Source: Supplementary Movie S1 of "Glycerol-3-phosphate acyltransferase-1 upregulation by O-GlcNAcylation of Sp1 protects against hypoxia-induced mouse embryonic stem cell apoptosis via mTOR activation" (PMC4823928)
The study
The authors culture mouse embryonic stem cells (line ES-E14TG2a) in normal or low oxygen (hypoxic gas: 2.2% O2, 5.5% CO2, 92.3% N2), with or without glucosamine, which they use to raise O-GlcNAc modification of proteins, and examine cell survival and lipid metabolism.

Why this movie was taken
It belongs to the live-cell imaging of colonies, in which colony area was measured. The three supplementary movies probably correspond to normoxia, hypoxia, and hypoxia with 10 µM glucosamine; this first one is probably the normoxia control, but neither the file nor its caption states the condition. Single panel, differential interference contrast, no fluorescent marker, grey levels only. The methods give one image every 10 min over 48 h in a temperature- and CO2-controlled chamber; the file has 193 frames, which does not match exactly, so the real frame interval is uncertain. No clock or scale bar is printed.

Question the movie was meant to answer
How do the size and appearance of the colonies behave over time in this culture condition?

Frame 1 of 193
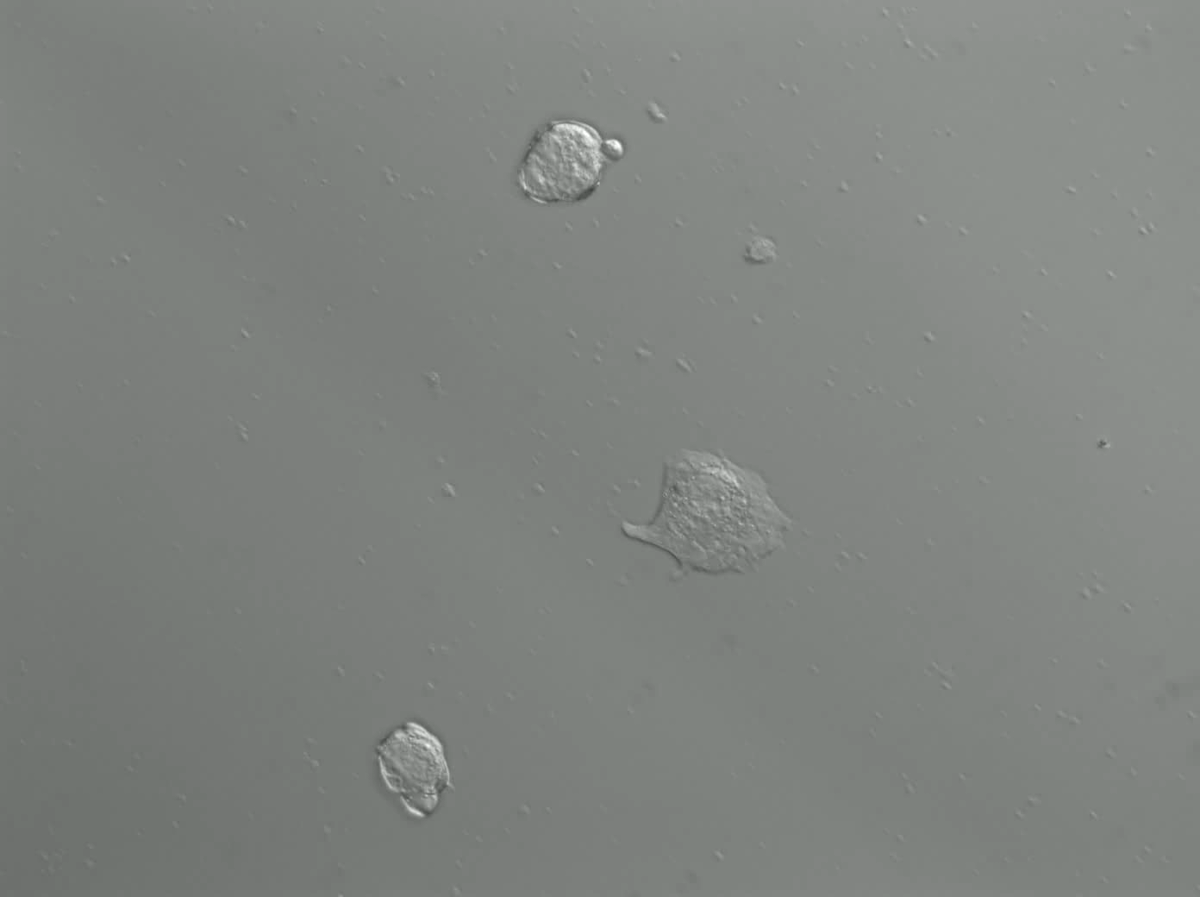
Mouse embryonic stem cells grow as small cohesive clusters whose size reflects the balance between division, death and spreading. In other work, E-cadherin junctions and cortical tension pull naive cells into smooth domes with hidden cell borders, while integrin adhesion flattens cells onto the dish; in serum with LIF they divide roughly every 11 to 14 hours (PMC6541595), fuelled by both glycolysis and respiration. The study asks how oxygen and O-GlcNAc modification, which links glucose supply to protein regulation, shift survival and lipid metabolism. This movie, probably the normoxia control, should show how colonies grow without that stress.

At the start the population is sparse, with three separate colonies and ample free surface, so crowding is not yet a limit. Two colonies are compact and domed: steep, sharply contrasted edges in DIC indicate thick, tightly cohesive clusters, probably of a dozen or more cells if the round body attached to the upper one is about one cell wide. The third has spread on the substrate, with a thin margin, a granular centre and one drawn-out protrusion, suggesting stronger adhesion and perhaps early differentiation, though DIC cannot establish identity. The attached round body could be a loosely held, dying or dividing cell, or a large bleb; the isolated granular body between the upper and spread colonies may be a dead cell or other debris, but its nature is open.

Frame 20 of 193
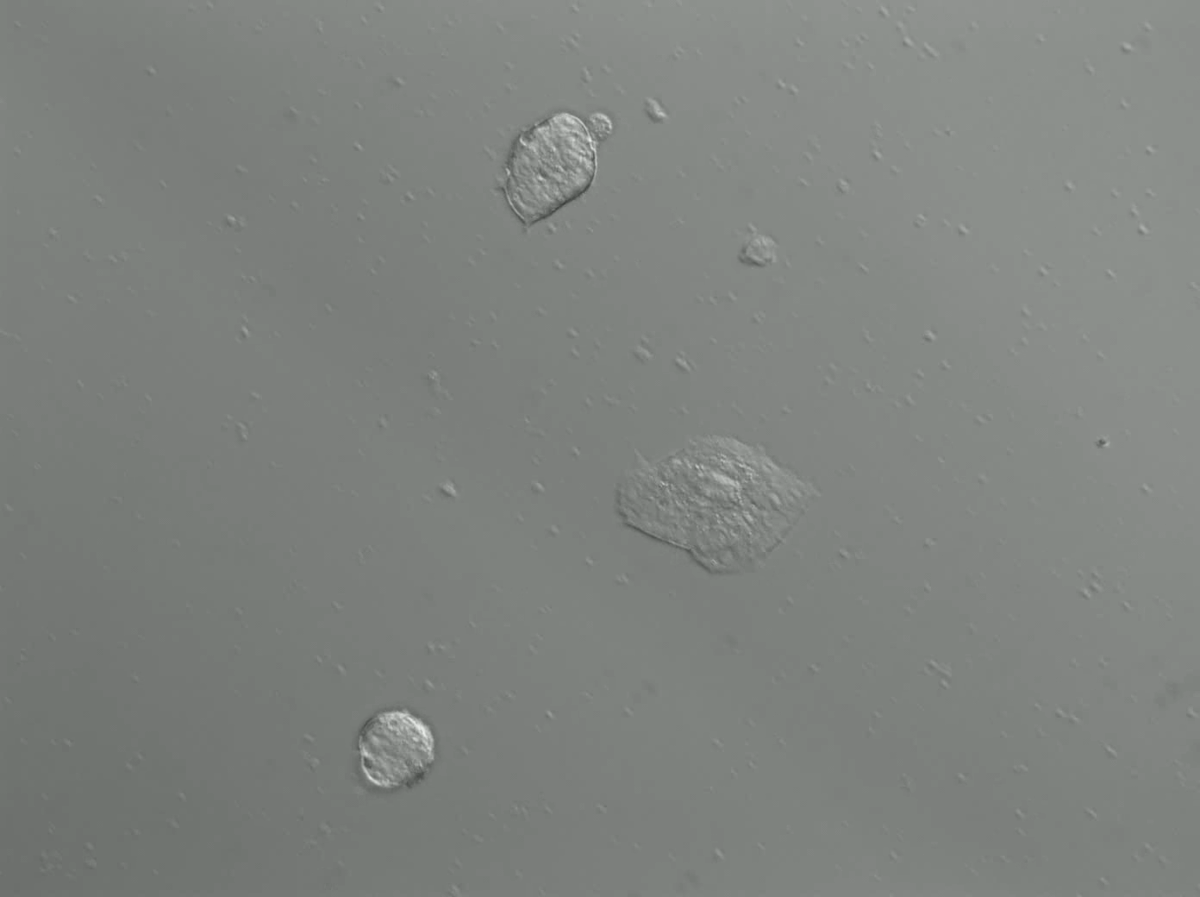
The spread colony is dividing while it re-spreads, whereas the lower colony only changes shape. A single large bulge on the spread colony's upper margin becomes two rounded cells between frames 12 and 13, and a bright rounded body a little farther in becomes two between frames 15 and 16. One-to-two changes within one frame, about 10 to 15 minutes, fit mitotic rounding and cytokinesis, though no furrow is resolved. Meanwhile its margin advances into the concave bay beside the protrusion, absorbing it by about frame 11, probably through actin-driven lamellipodia pulling on integrin contacts. The footprint gains roughly a quarter in about 3 to 5 hours, which division could supply but flattening probably shares.

The lower colony draws its bulging peripheral cells into a smooth sphere, mostly by frame 4, with almost no gain in area, as expected if cadherin junctions and cortical myosin compact it. The upper colony elongates, pushing out a pointed end away from its attached body. That body has turned granular and low in contrast without splitting, which favours a dying cell over a dividing one.

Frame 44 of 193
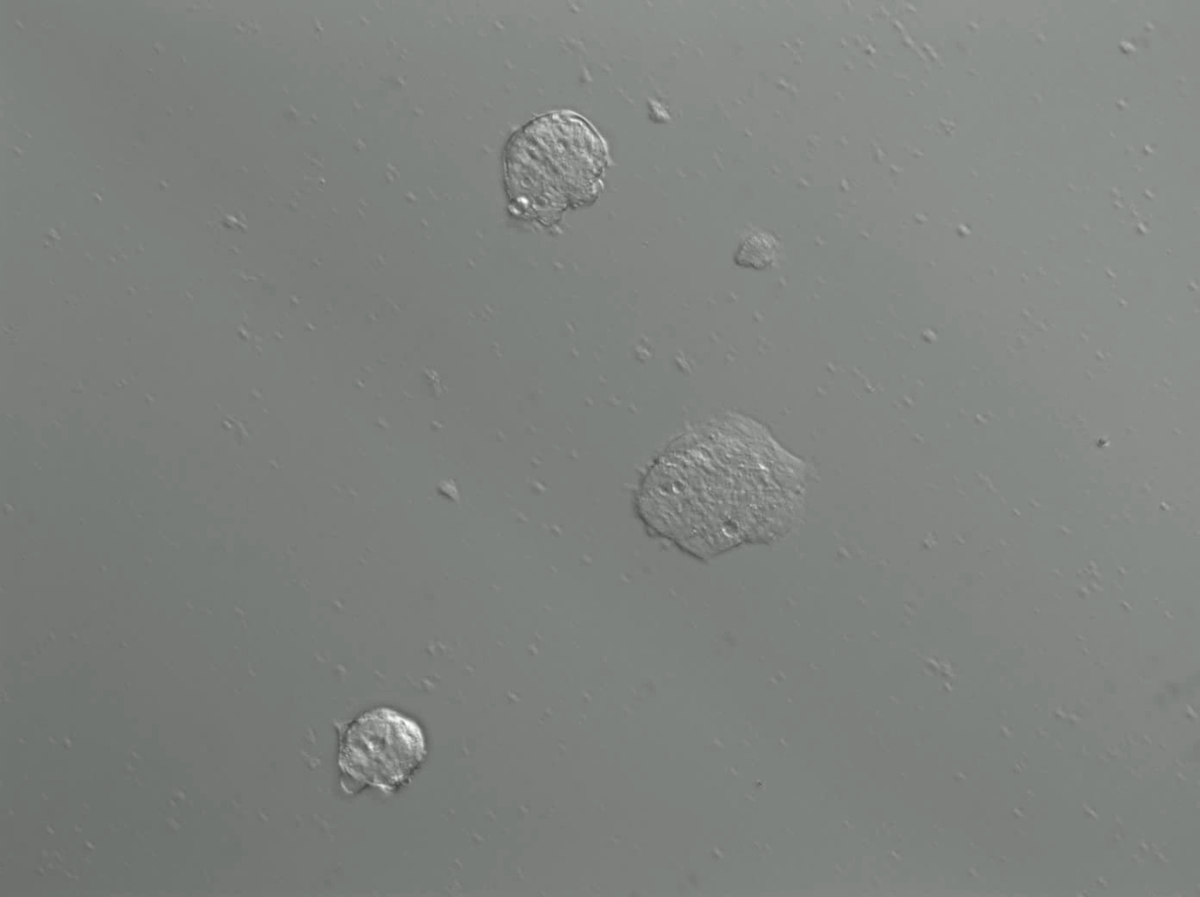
The colonies repeatedly loosen and re-seal at their edges, probably because cell rounding and cortical blebbing compete with junctional cohesion. In the spread colony an elongated bright body at frame 21 becomes two at frame 22, which fits another division. Several cells then round up from frame 24, the lower edge pulls in, and knobbly cells left there from frames 28 to 36 are reabsorbed by about frame 42. This fits mitotic cells loosening their contacts and daughters re-spreading, though blebbing or dying cells could look similar. More round cells come and go at frames 38 to 42. The long lobe retracts, so the colony becomes rounder with almost no area gain; three round inclusions may be vacuoles or engulfed remnants.

The compact colonies bulge at frame 24 and smooth over. The lower one pushes out a stalked body at frame 33 and has largely withdrawn it by frame 36. Both footprints end about a tenth or more larger, consistent with proliferation or slight flattening. The upper colony's attached body shifts around the flank and shrinks, and is gone by frame 44, probably a dying cell that was lost or engulfed. A separate bright sphere appears at the base at frame 38 and persists, beside an edge that is ragged by frame 44.

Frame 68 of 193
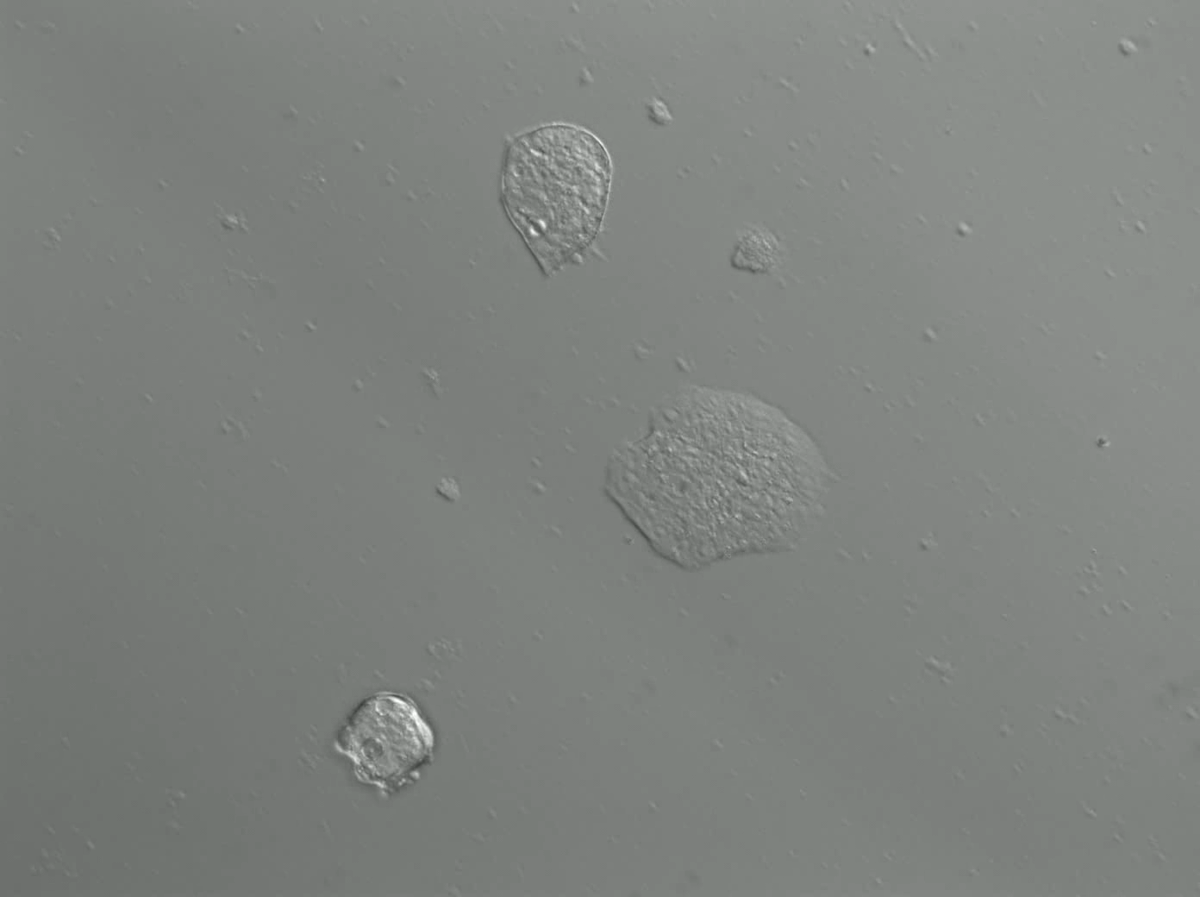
The colonies are now diverging: one is spreading into an epithelium-like sheet, while the lower one stays contracted. The spread colony advances on nearly all sides, gaining about half its area in about 4 to 6 hours. An 11 to 14 hour cycle alone would add roughly a fifth to just under a half, and the colony's relief becomes shallower, so cells are probably flattening through integrin adhesion while also multiplying. Round bulges at its edge at frame 48 are gone by frame 50. Its round inclusions shrink and fade by frame 68, perhaps as vacuoles collapse or engulfed remnants are digested.

The upper colony gains about a quarter. It seals its ragged base, then from about frame 60 draws out a tapered tip, probably anchored by adhesions under tension. The bright sphere at its base comes to lie within the outline by about frame 50 and stays there, so neighbours may have covered or engulfed it.

The lower colony bulges at frame 48, rounds up by frame 52, then roughens again with a gain of about a fifth, and a large round inclusion, probably a vacuole, stands out inside it from about frame 54. This recurrence supports competition between blebbing or rounding and cohesion; small bodies at its base may be shed cells or blebs.

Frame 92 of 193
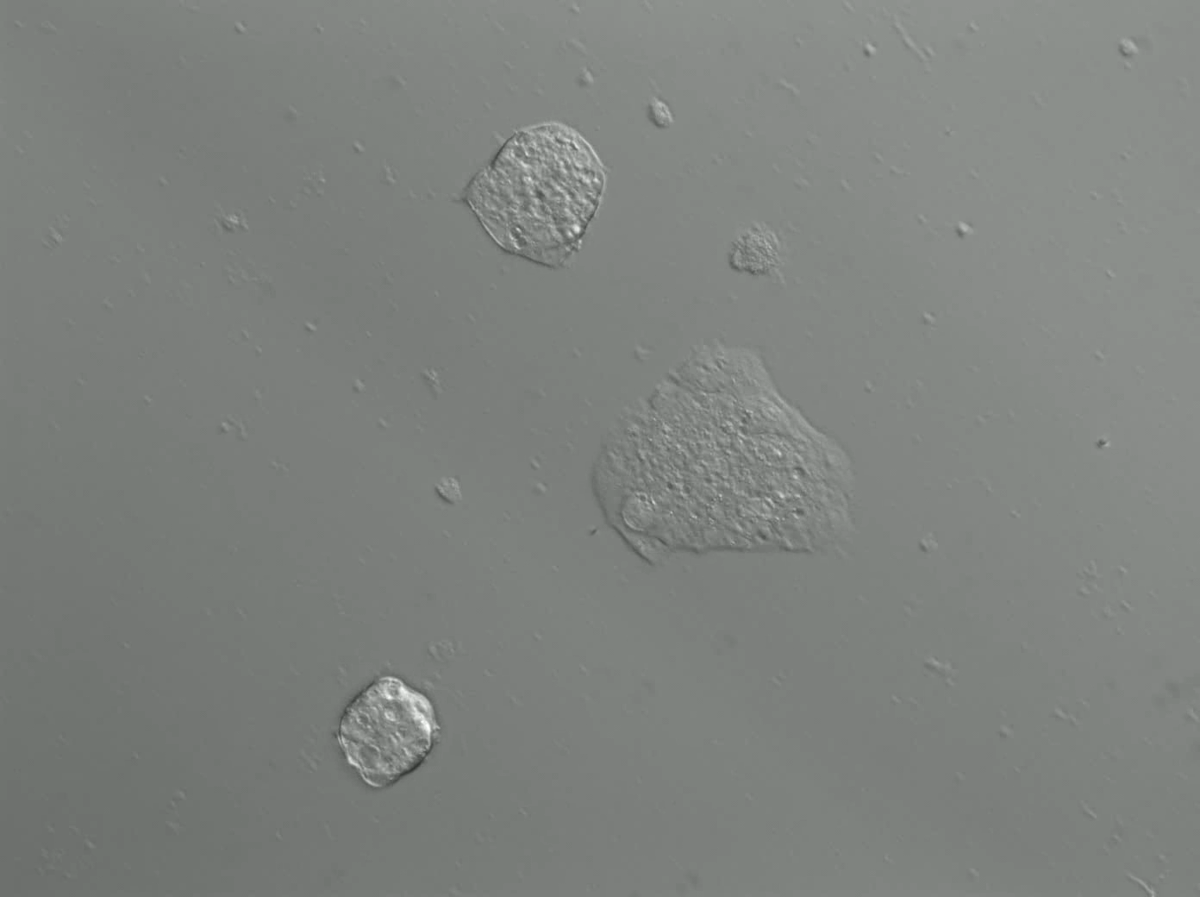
The spread colony goes through a burst of cell division. A rounded cell near its outer flank at frame 72 gives way to two bodies at frames 73 to 74; a large round cell in the upper part is single at frame 80 and two separate spheres at frame 81; another just below it is single at frame 83 and a pair at frame 84. Each split takes about one frame, 10 to 15 minutes, as expected of anaphase and cytokinesis, although furrows are not resolved. A dark cleft opens inside the sheet near the outer flank at frames 80 to 83 and closes, so cohesion loosens locally while cells round up. Another large round cell is present at frame 92.

This colony also pushes out an upper lobe and straightens its lower edge, gaining about a third in area, less than in the preceding interval of equal length, so flattening probably contributes less now.

The upper colony sheds a small round body beside its tip at frames 80 to 84, then forms a new lateral point by frame 88 while its base broadens, suggesting adhesions turn over. The lower colony stays domed, gaining about a tenth; bodies bulging beneath it at frame 88 are gone by frame 92, favouring reabsorbed blebs or cells over shedding.

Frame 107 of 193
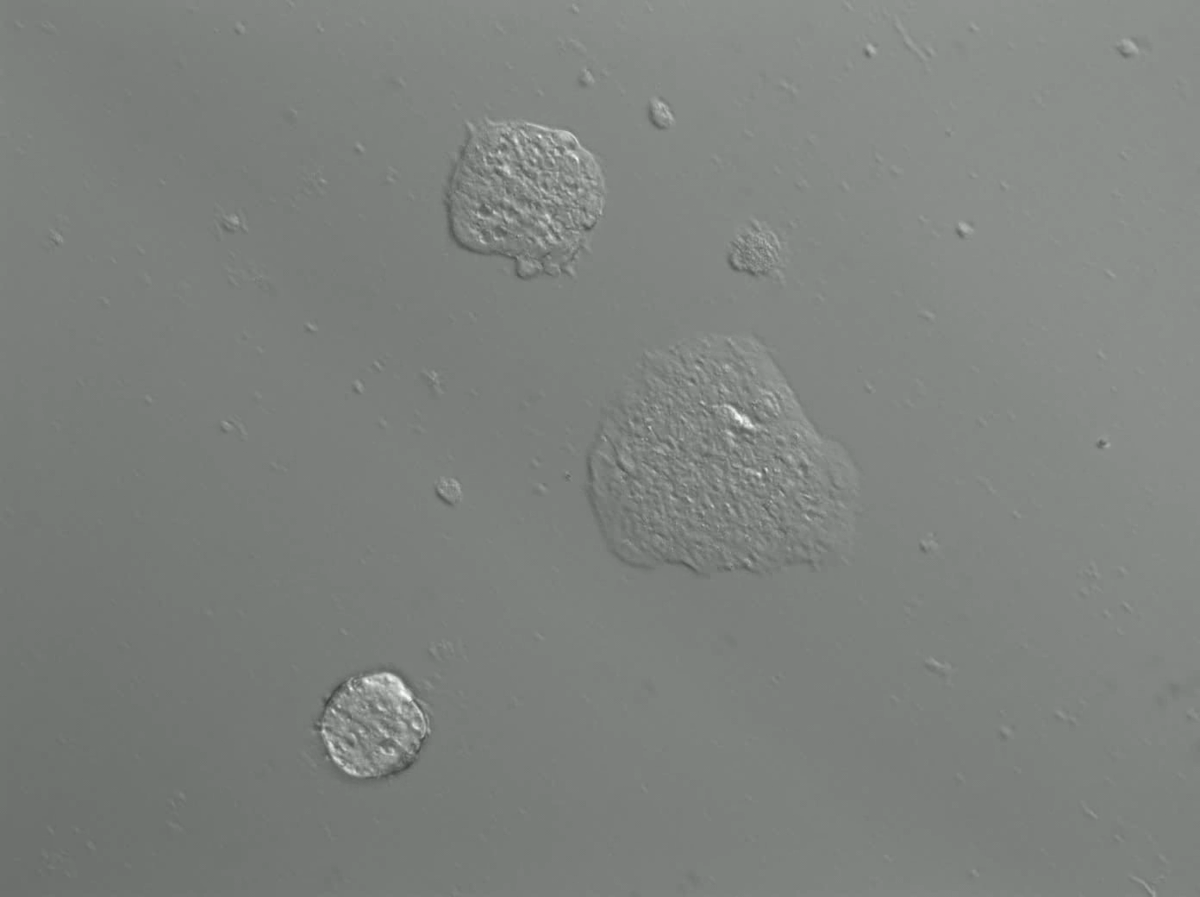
The upper colony now spreads fastest, gaining about a third in footprint in roughly 2.5 to 4 hours, more than division alone should supply, so its cells are probably flattening as adhesion to the dish strengthens. A narrow basal tip trails out around frames 99 to 102 and becomes a knobbly fringe by frame 107, while the edge loses relief; a slight focus change could exaggerate the softer look. Several round inclusions, probably vacuoles, line its lower flank. Only the lower colony stays strongly domed.

The spread colony keeps dividing and gains about a fifth. Its large round cell at frame 92 is replaced by two bodies at frame 93, and a second close pair stands near the base in the same frame; all have merged into the sheet by about frame 97. The notch beside the upper lobe, where a small round body sits at frame 95, fills, and the outline becomes more evenly convex. Another rounded cell at frames 104 to 105 turns into a bright, irregular rod at frames 106 to 108, which fits mitosis or apoptotic condensation.

The lower colony bulges below at frame 95 and on its flank at frame 105, recovering within a few frames each time, so cohesion still outlasts these blebs or rounded cells.

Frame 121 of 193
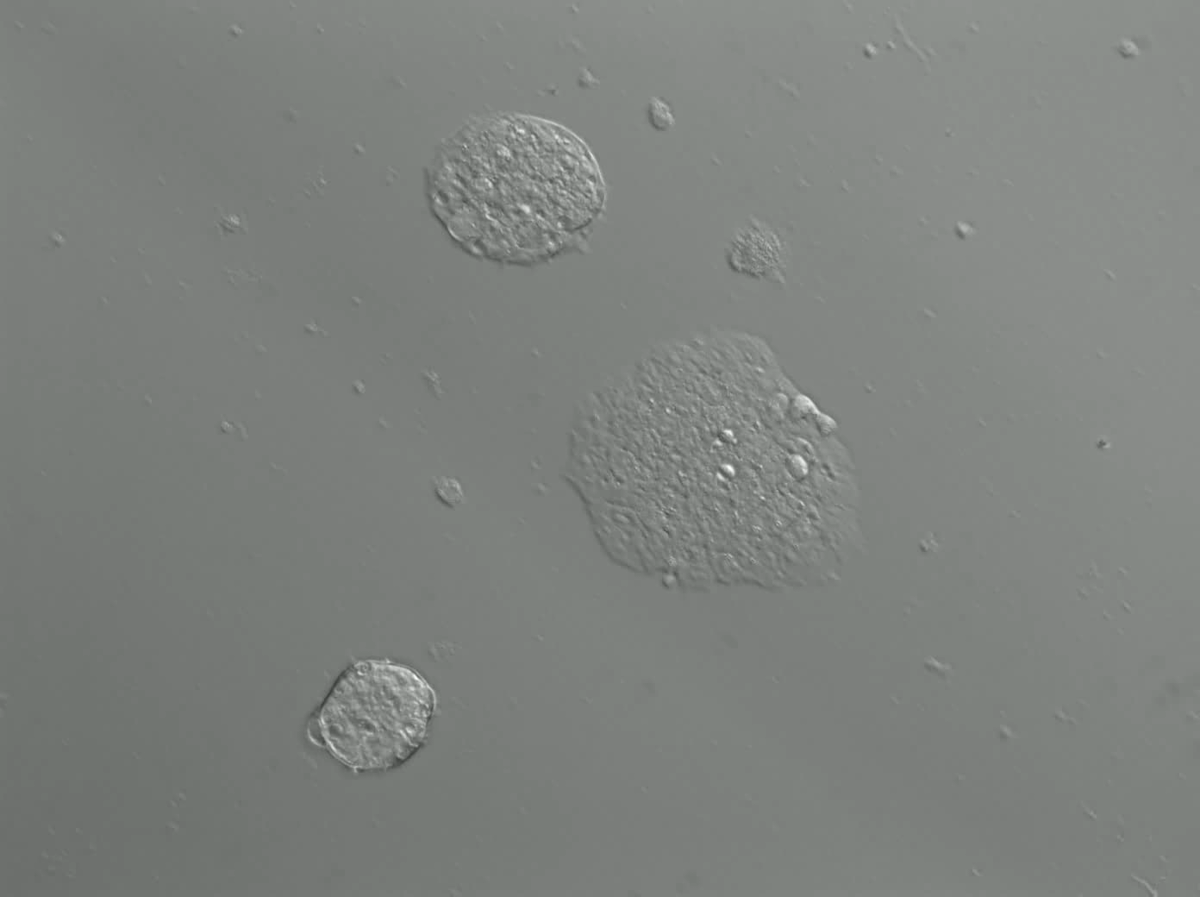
Division and death now proceed side by side in the spread colony. Round cells appear, often as similar pairs, on the inner flank at frame 109 and on the outer flank at frames 111 to 112, and each group settles within about two frames, as expected of mitotic rounding and re-spreading or of reversible blebs. More line the upper and outer edge at frame 116. Two large round cells stand out there by frame 119 and both become pairs between frames 120 and 121, which fits two cells dividing almost together, although no furrow is resolved.

Small, bright, unequal bodies appear abruptly inside the sheet at frame 115, roughly one cell diameter from where a cell had condensed at frames 106 to 108, and drift into two groups by about frame 118 without flattening. Sudden fragmentation that does not recover favours apoptosis; whether that condensed cell was the source is a guess. The margin still advances, adding about a seventh in area.

The upper colony absorbs its fringe and basal tip, becoming a broad, smooth oval with a crisp rim, so cohesion is regained while it enlarges slightly. The lower colony gains about a tenth and stays domed, with a clear rounded bulge, probably a bleb, at its flank by frame 121.

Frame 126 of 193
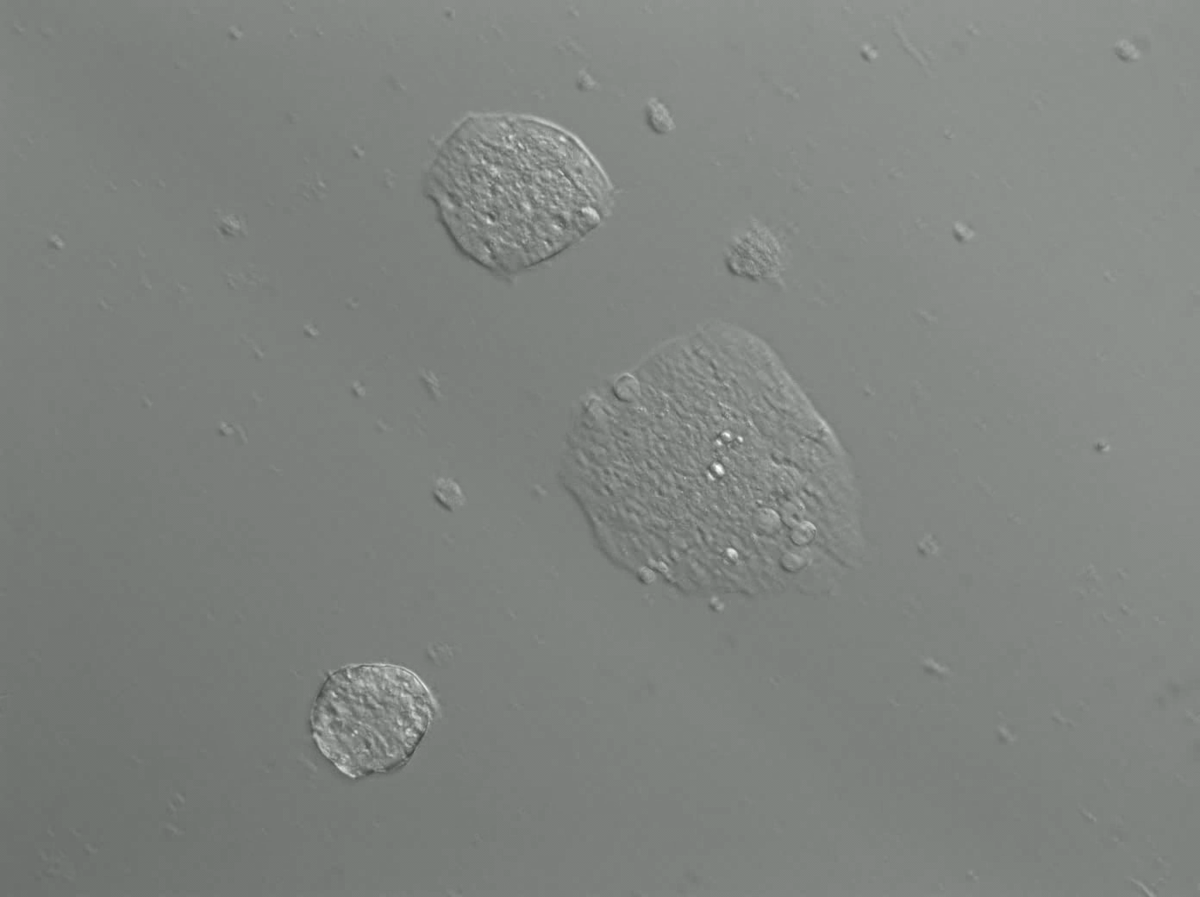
The spread colony is still cycling cells through rounding, now with a sequence that fits division. Two large round cells emerge near its lower outer flank by frame 124; by frames 125 to 126 one is replaced by a close pair of smooth bodies, while the other persists. Mitosis explains this better than fragmentation, though no furrow is resolved. The rounded cells on the flank above are gone by frame 124, leaving a smooth margin, and new ones appear on the opposite edge at frame 125.

The bright central bodies neither enlarge nor re-spread, and the upper group breaks into smaller pieces, strengthening the case for apoptotic debris. A second site develops at the base: small round bodies gather there from frame 121, one lies just outside the margin by frame 125, and a bright, compact body appears inside it at frame 126. Death thus probably coexists with proliferation in two places, while area rises only about a twentieth over this short interval.

The upper colony reabsorbs a basal bulge by frame 123, then becomes angular with short points, probably where adhesions resist cortical tension. The lower colony's flank bulge is gone by frame 124, as expected of a reversible bleb rather than a shed cell.

